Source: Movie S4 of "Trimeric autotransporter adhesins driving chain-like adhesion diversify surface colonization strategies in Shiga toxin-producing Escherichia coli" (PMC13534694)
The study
The authors film STEC carrying the surface adhesin EibG, known for a chain-like adherence pattern on host cells, on glass, on HEp-2 cells and under fluid flow, and compare related adhesins.

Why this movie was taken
It is part of the flow-chamber experiments. Bacteria, most likely strain JNEC-KY208Δstx1 (Shiga toxin gene deleted, eibG intact; the strain is not named for this movie), settled on glass and LB medium was then pumped through at room temperature, entering from the right in the paper's schematic. Single phase-contrast panel, no fluorescent marker; bacteria appear dark. The first frame is labelled 22 µm/s (near-surface flow speed); the matching figure describes about 70 min at this speed, then 22 mm/s for 1 min. The last frame shows no flow label. Clock read as h:min:s, 00:00:00 to 01:12:00. Scale bar 50 µm.

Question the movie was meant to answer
How do surface-attached bacteria and their arrangement change over time under slow flow, and when the flow is made much faster?

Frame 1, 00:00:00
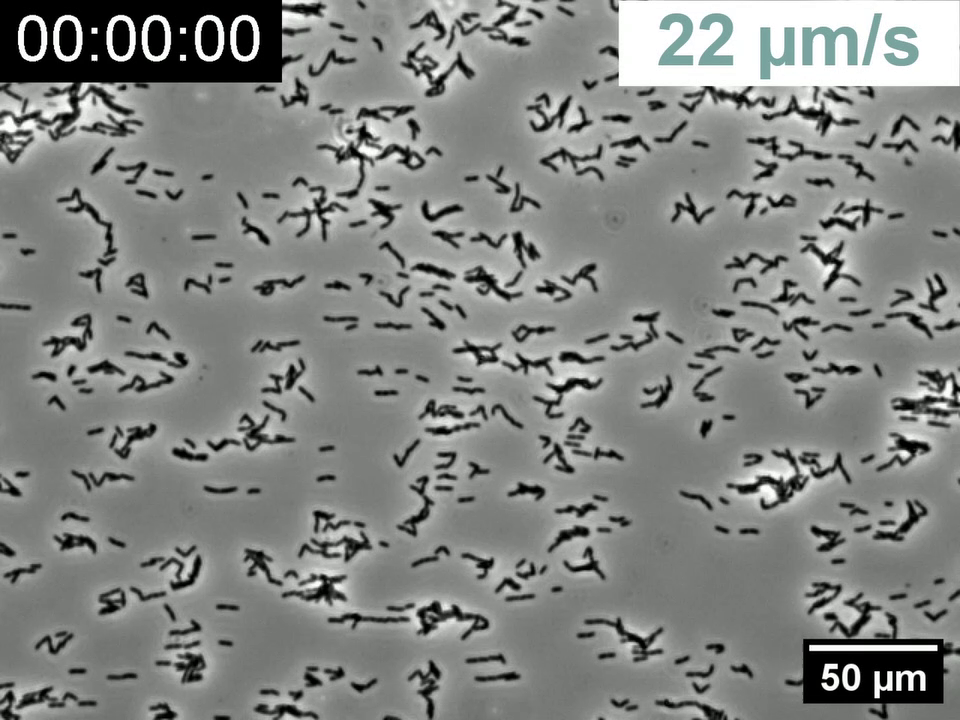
The bacteria here are rod-shaped STEC cells that have settled on glass, with LB medium passing over them at about 22 µm/s near the surface. The strain probably carries EibG, a trimeric autotransporter adhesin: three identical chains build a barrel anchored in the outer membrane and a fibre projecting outward. Such adhesins typically let cells hold both surfaces and one another. EibG is known for chain-like adherence on host cells, though phase contrast shows only cell bodies, not the adhesin.

At the start, the population is already attached as a patchy, mostly single layer. Lone rods and pairs lie beside zigzag chains whose members meet at or near their poles, V-shaped and branched groups, and a few compact clumps whose bright halos suggest cells stacked or lifted off the glass. The angled joints fit adhesion between cells, but incomplete separation after division could also contribute, and one frame cannot distinguish them.

Many lone rods lie along the flow axis, probably because drag has turned cells held at one point, whereas many linked cells point elsewhere. Slow flow supplies nutrients with little pull, so the experiment can test whether cells grow, rearrange or join chains, and then whether their bonds survive roughly thousandfold faster flow.

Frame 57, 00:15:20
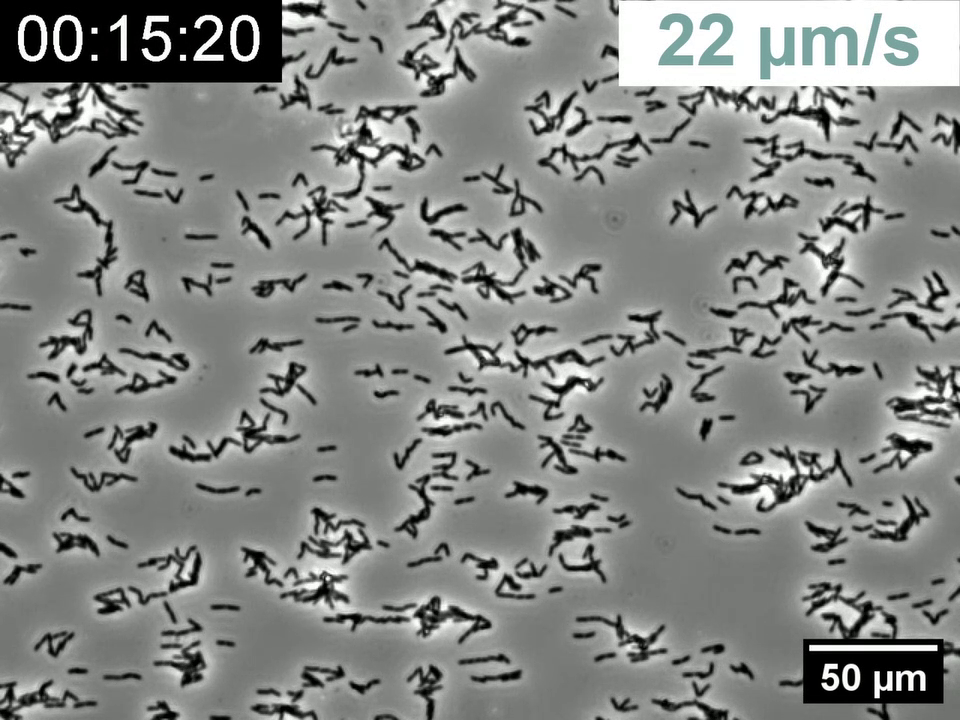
The attached bacteria are growing in place. Over about 15 minutes, many rods and pairs become modestly longer, and neighbours in several groups come closer or touch. The change is gradual, as expected if cells insert new envelope along their sides while feeding on the passing LB at room temperature. The clusters otherwise keep their layout, including the long bent chain crossing the flow, so elongation explains most of the extra cell area better than capture of drifting cells.

Several flow-aligned rods extend mainly at their downstream ends while their upstream ends barely move, which fits attachment near the upstream pole with drag holding the free end downstream. In linked groups, elongation seems to change some joint angles and curve a few chains, probably because cells bound to glass or neighbours cannot slide freely.

I see no widespread detachment, so adhesion withstands this flow. EibG is a plausible contributor, but without an adhesin-deficient strain this movie cannot assign the hold to it.

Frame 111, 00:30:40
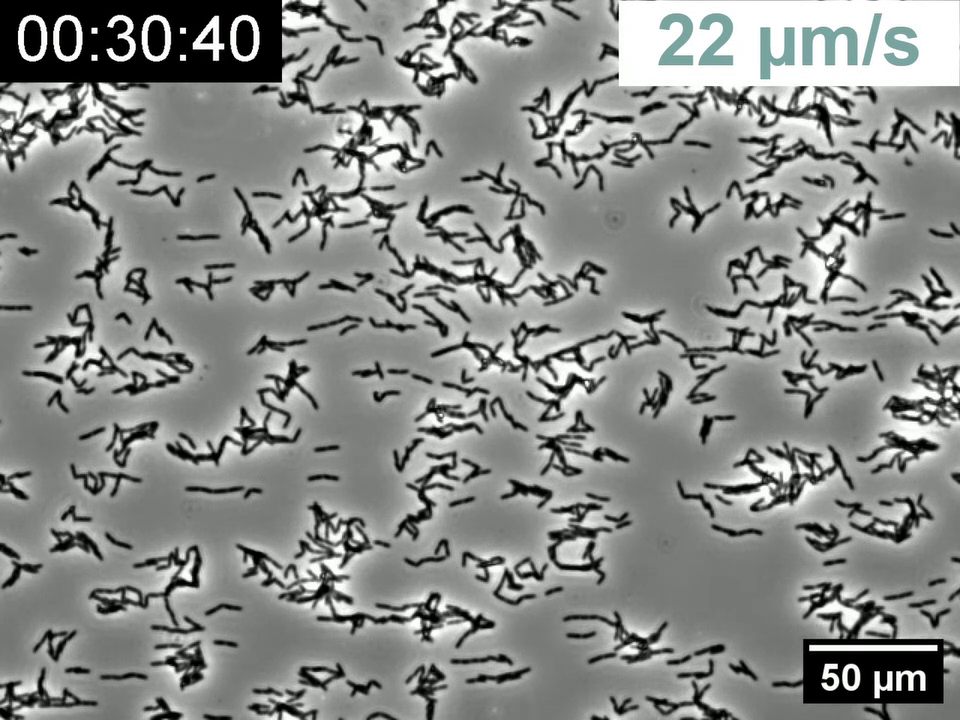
The attached bacteria keep growing, and their growth is now knitting separate groups into larger networks. In the middle of the population, neighbouring clusters that had gaps between them now form nearly continuous, branched chains along the flow. Gaps close gradually as resident cells lengthen toward each other, with no obvious large arrivals, so growth in place explains more of this than capture from the medium. Whether the new contacts are adhesive bonds is not yet shown; EibG could stabilise them.

Isolated flow-aligned rods and pairs still extend mostly downstream, supporting upstream anchoring. Some cells have probably divided, but phase contrast at this scale rarely resolves the septa, so longer segments may be one cell or two daughters still joined.

Small bright spots appear within several crowded groups, probably where confined, elongating cells tilt or ride up off the glass. Most clusters hold position, so slow flow is still not clearing the population.

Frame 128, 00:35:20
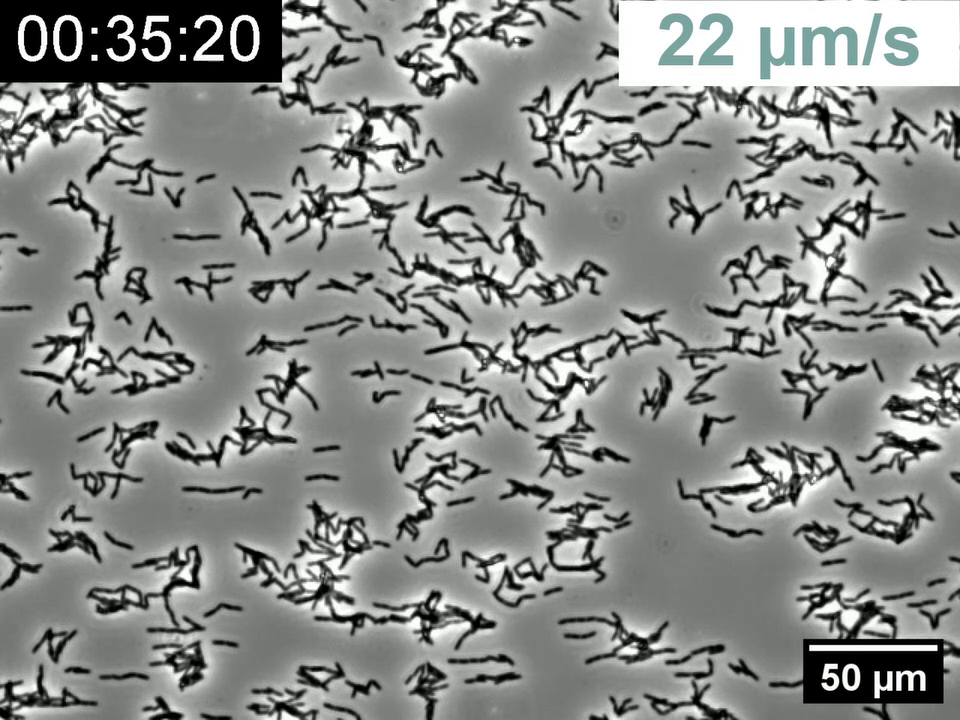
The attached bacteria continue slow growth in place, and over these five minutes most of the network changes only slightly. Flow-aligned rods and short chains gain roughly a micrometre or less, again mostly at their downstream ends, while most larger clusters and their branch points keep their places.

A few joints give way abruptly. Near the top of the long chain that crosses the flow, a rod in a small zigzag group lets go by 00:31:20 and pivots away, leaving its former partners as a separate V. Near the bottom of the population, a flow-aligned chain trailing from a cluster shifts sideways as a unit by 00:31:40, and an arched chain flips over by 00:32:40. Each change falls within one 20-second step and the cells stay on the glass, so some contacts can yield without detachment. Elongation pushing against fixed contacts probably builds stress until a weak contact gives way, though completed division could also free such a joint.

Within crowded groups, some bright or blurred spots fade and others appear, so cells there are probably tilting in and out of the focal plane rather than steadily stacking. I see no broad detachment.

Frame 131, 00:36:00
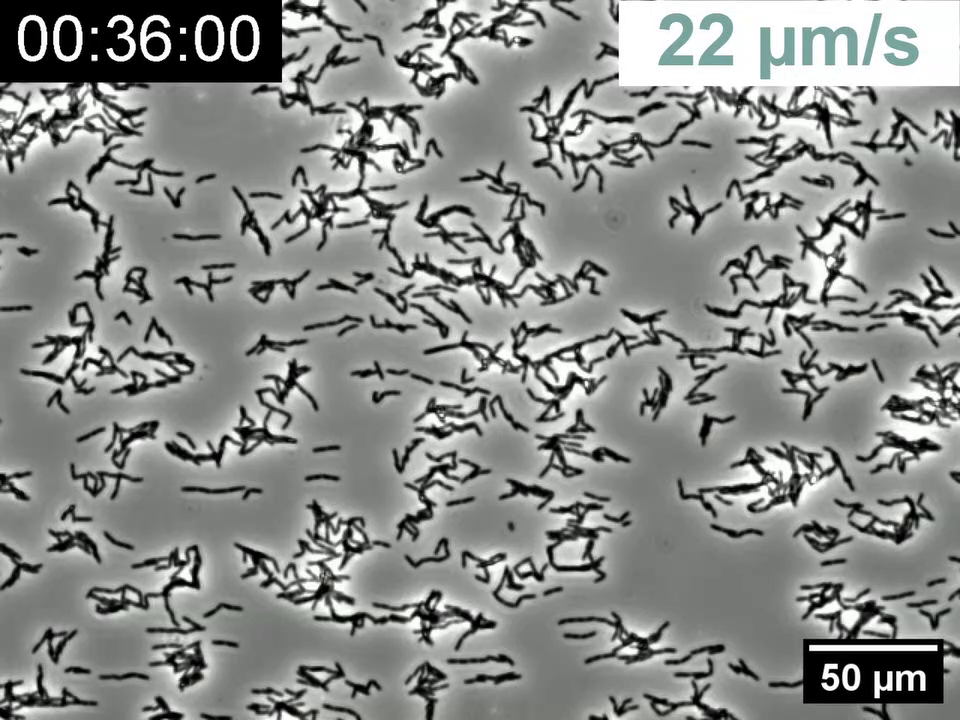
The attached network is essentially unchanged over these 40 seconds: chains, branch points and lone flow-aligned rods keep their positions, and I see no joint yield and no attached cell leave. This fits slow growth. If these cells take an hour or more to double at room temperature (a guess), each would lengthen by only a few hundredths of a micrometre, too little to see here. It also suggests that the bonds bear the steady drag without continual slipping, so rearrangements like the earlier V are occasional events rather than constant creep.

The one newcomer is a compact, dark body, about 2–3 µm across, in the open glass just downstream of the box-shaped cluster, visible only at the end of the interval. It could be a bacterium drifting past, since this flow crosses the field in less than the 20 seconds between clock steps, or a cell that has just landed, perhaps standing on end. Only its persistence would show capture.

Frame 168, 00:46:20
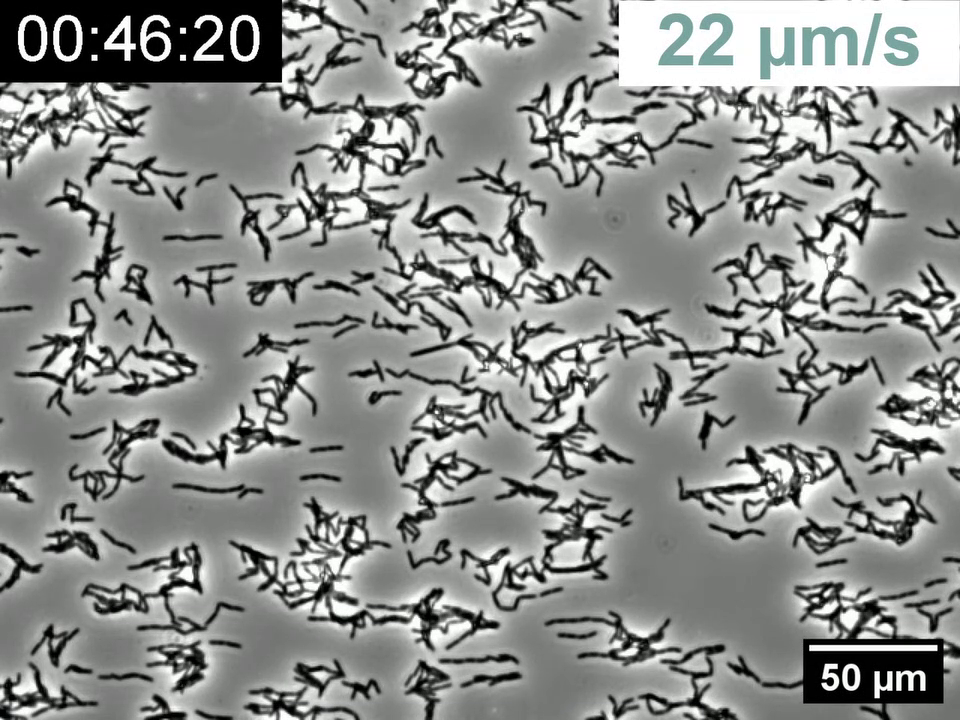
The attached bacteria keep elongating, and their growth links more neighbours while the network largely holds its shape. The long flow-aligned chain left of centre has gained about 4 µm on roughly 31 µm, nearly all downstream, while its upstream end stayed put. If that rate is typical, cell mass would double in about an hour, roughly matching my earlier guess.

The same steady lengthening closes gaps: the broken line of rods beneath the central network is now nearly continuous, and a slanted chain left of the upper cluster touches its neighbours. Resident cells account for these contacts. The compact body seen at 00:36:00 was gone by the next view at 00:36:20, so it was a cell drifting by rather than one captured.

In crowded groups, including the large cluster right of centre, cells shift and more bright spots appear, probably because growing rods buckle or tilt off the glass where both ends are held. I see no broad detachment, so neither growth stress nor slow drag is overcoming most attachments.

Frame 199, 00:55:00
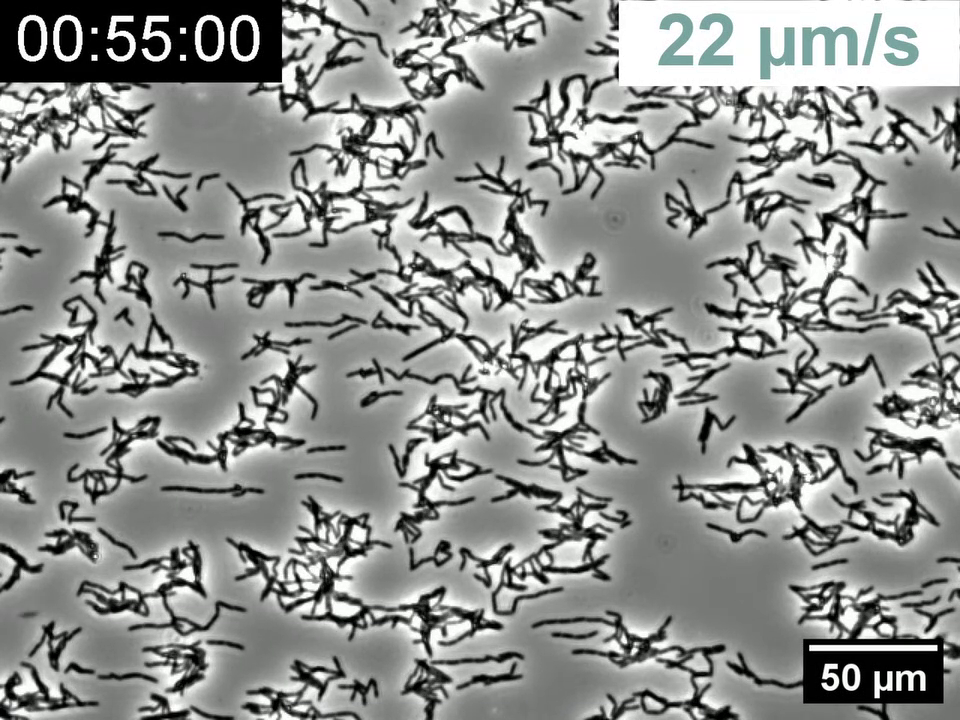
The attached bacteria keep elongating, and one growing chain has given way abruptly. At the upstream tip of the central network, an angular, peaked group of rods keeps nearly the same shape until 00:54:20. By 00:54:40 its outer arm has swung downstream, and by 00:55:00 the arm is folded into a tighter knot while the chain behind it stays put. A fold completed within about 40 seconds, after minutes of near stillness, fits a contact slipping or breaking and letting rods pivot. Growth stress may have loaded it, and the downstream swing suggests drag moved the freed arm. The cells remained attached, so a joint failed rather than the group's hold on the glass.

Elsewhere growth is smooth. The long flow-aligned chain at left gained about 5 µm on roughly 36 µm, again at its downstream end, suggesting mass doubling in about 45–50 minutes. Similar downstream extension appears in other aligned chains. I see no broad loss or capture of cells, so adhesion still withstands slow flow and resident growth explains the added cell area.

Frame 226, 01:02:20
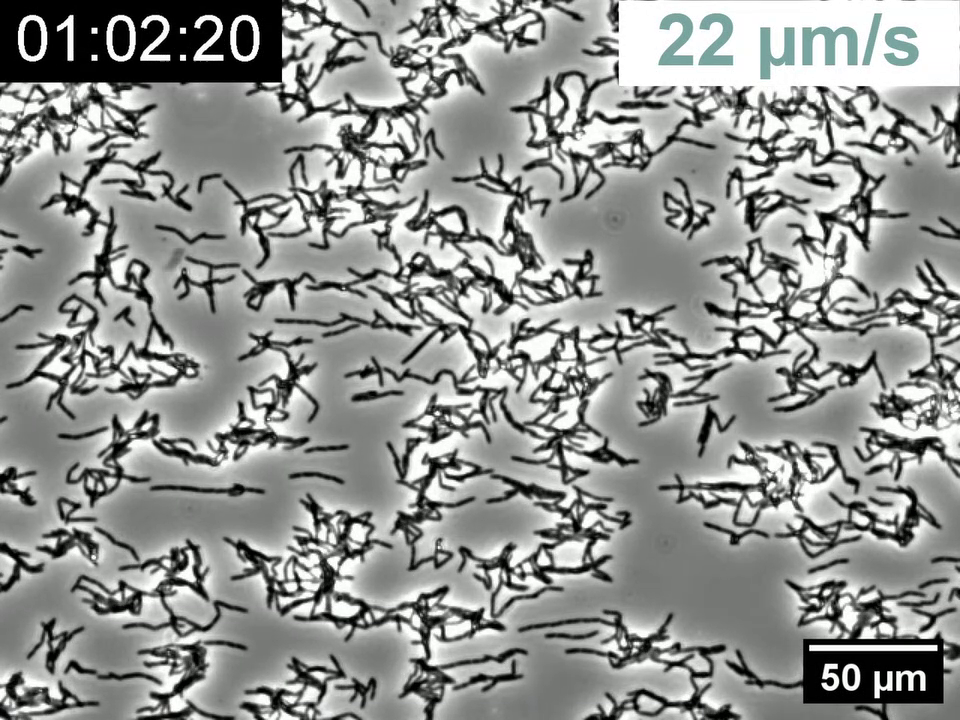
The attached bacteria keep growing, and a bridge between two groups has now failed. At upper right, a thin arm of rods joined a small branched cluster to the larger group upstream until 01:00:00. By 01:00:40 its upstream end is free, by 01:01:00 the arm stands across the flow, and by 01:02:20 it has folded back against its own cluster, leaving open glass between the groups. The swing follows the flow, so drag probably carried the arm once its contact let go. Growth may have loaded that contact, and completed division could also have freed it. The small cluster stays in place, so, as in the earlier fold, a cell–cell joint yielded before the hold on the glass. Another joint yields by 01:00:00 in the zigzag group near the long cross-flow chain, whose lower rods drop into line with the flow.

The long flow-aligned chain at left gained about 5 µm on 41 µm, again downstream, suggesting doubling in roughly 45 minutes. That is quick for *E. coli* at room temperature, but lone flow-aligned rods lengthened at a similar pace over the first half hour, so the chain is not exceptional; the chamber may have been warmer than stated. A shorter chain above it grew more bent, probably buckling between attachments. I see no broad detachment.

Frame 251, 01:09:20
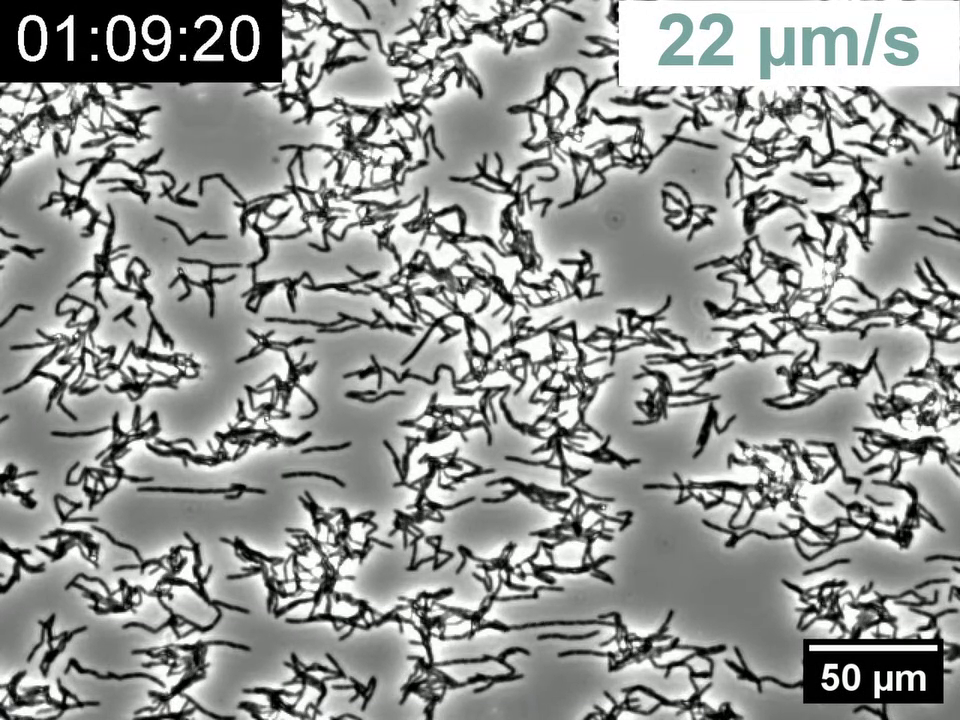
The attached bacteria are still growing in place, and elongation keeps turning gaps between groups into contacts. Near the bottom of the population, a flow-aligned chain has lengthened downstream until it meets the next branched cluster. Left of the central network, an arm crossing the flow now reaches the chain beside it. These contacts could be adhesive, perhaps through EibG, or simply touching cells.

The long flow-aligned chain at left gained about 5 µm on roughly 45 µm, again downstream, suggesting doubling in about 45 minutes. Its growth therefore shows no clear slowing or acceleration. Over the whole period cell axes have become steadily less aligned with the flow than at the start, probably because growing rods buckle and pivot where their ends are held.

The small isolated cluster at upper right has reshaped into a rounded loop without leaving its place, probably because its joints pivot as its rods lengthen. Dark streaks over open glass at 01:06:00 are gone by 01:06:20, fitting bacteria drifting by uncaptured. I see no broad detachment, so the network enters the planned fast-flow test larger and more interconnected than it began.

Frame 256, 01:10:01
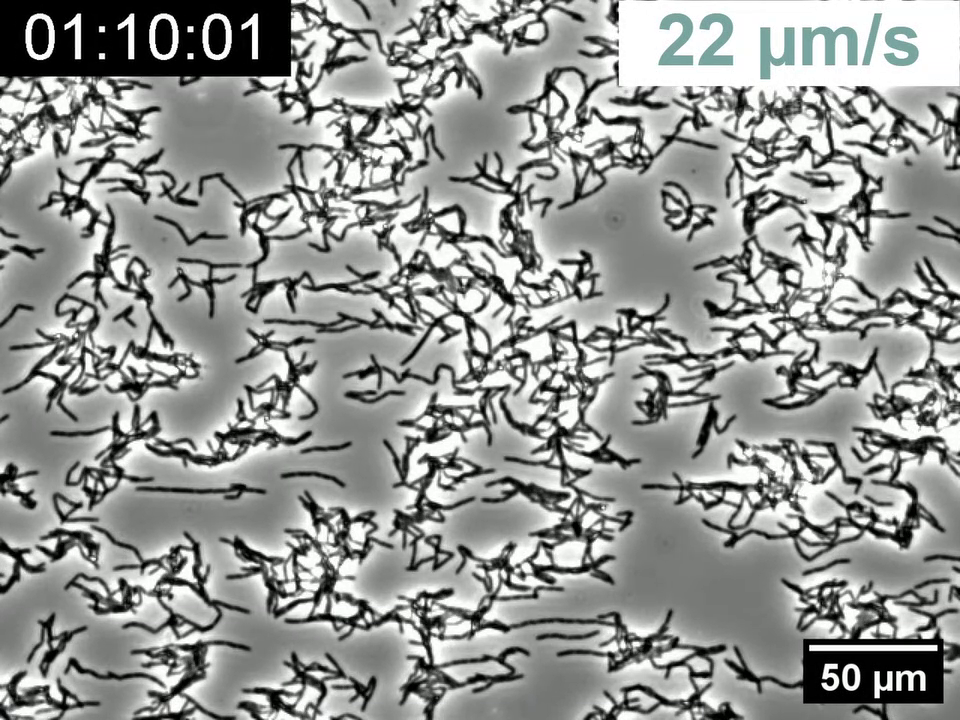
The attached network holds still over these 41 seconds: chains, branch points, the rounded loop and the lone flow-aligned rods keep their places, and I see no joint yield, no attached cell leave and no newcomer settle. Growth is probably continuing, but at a doubling time of about 45 minutes even the long flow-aligned chain at left, about 50 µm long, would gain only about half a micrometre, close to the limit of what can be seen here.

From 01:10:00 the clock advances in steps of a second or less instead of 20 seconds, while the flow label still reads 22 µm/s. On this shorter timescale the rods and free chain ends show no obvious wobble, so most are probably held close to the glass or stiffly to neighbours rather than swinging on loose tethers. This is the baseline for the faster flow: displacement within seconds could not be explained by growth and would point to drag.

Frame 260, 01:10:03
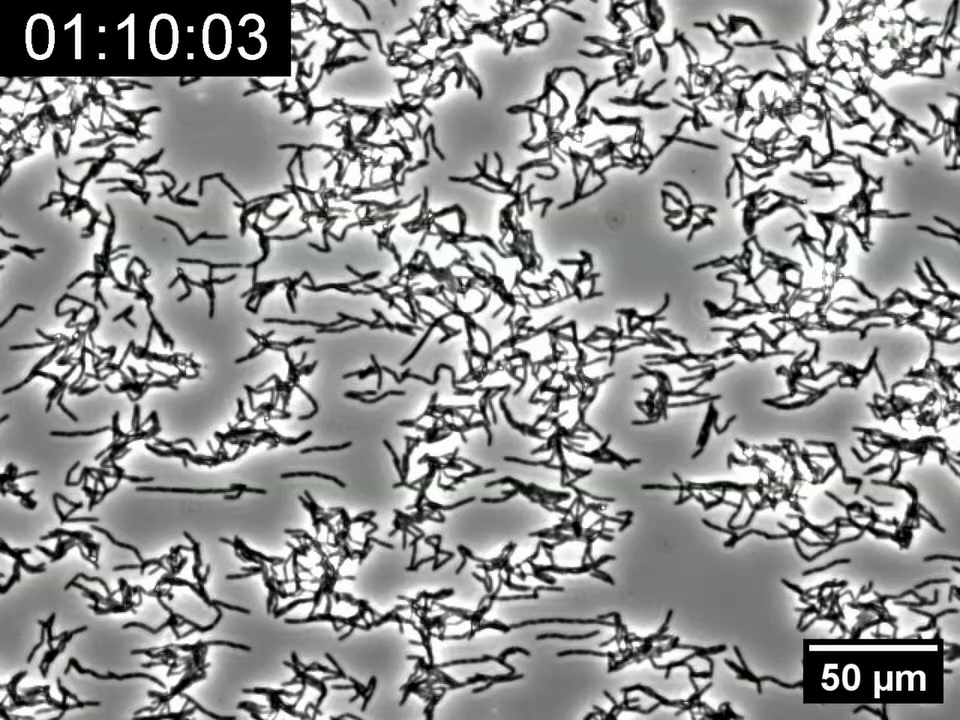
The attached network stays put across these two seconds: chains, branch points, the rounded loop at upper right and the free ends of flow-aligned rods keep their places, and no cell visibly leaves or joins. The dense, bright-haloed group now visible at upper right was hidden behind the flow label, so it is not a new arrival.

The 22 µm/s label disappears at 01:10:02, which may mark the switch between flow speeds, but the movie does not state the flow here and no streaks of drifting cells reveal it. If the pump has paused, the lack of recoil suggests that slow drag was not noticeably stretching the chains, because loosely tethered rods or elastic joints should relax within a second or so. If fast flow has already begun, the cells' contacts are bearing it without visible give. The frames so far cannot separate these readings, so this is not yet evidence that the network resists strong flow.

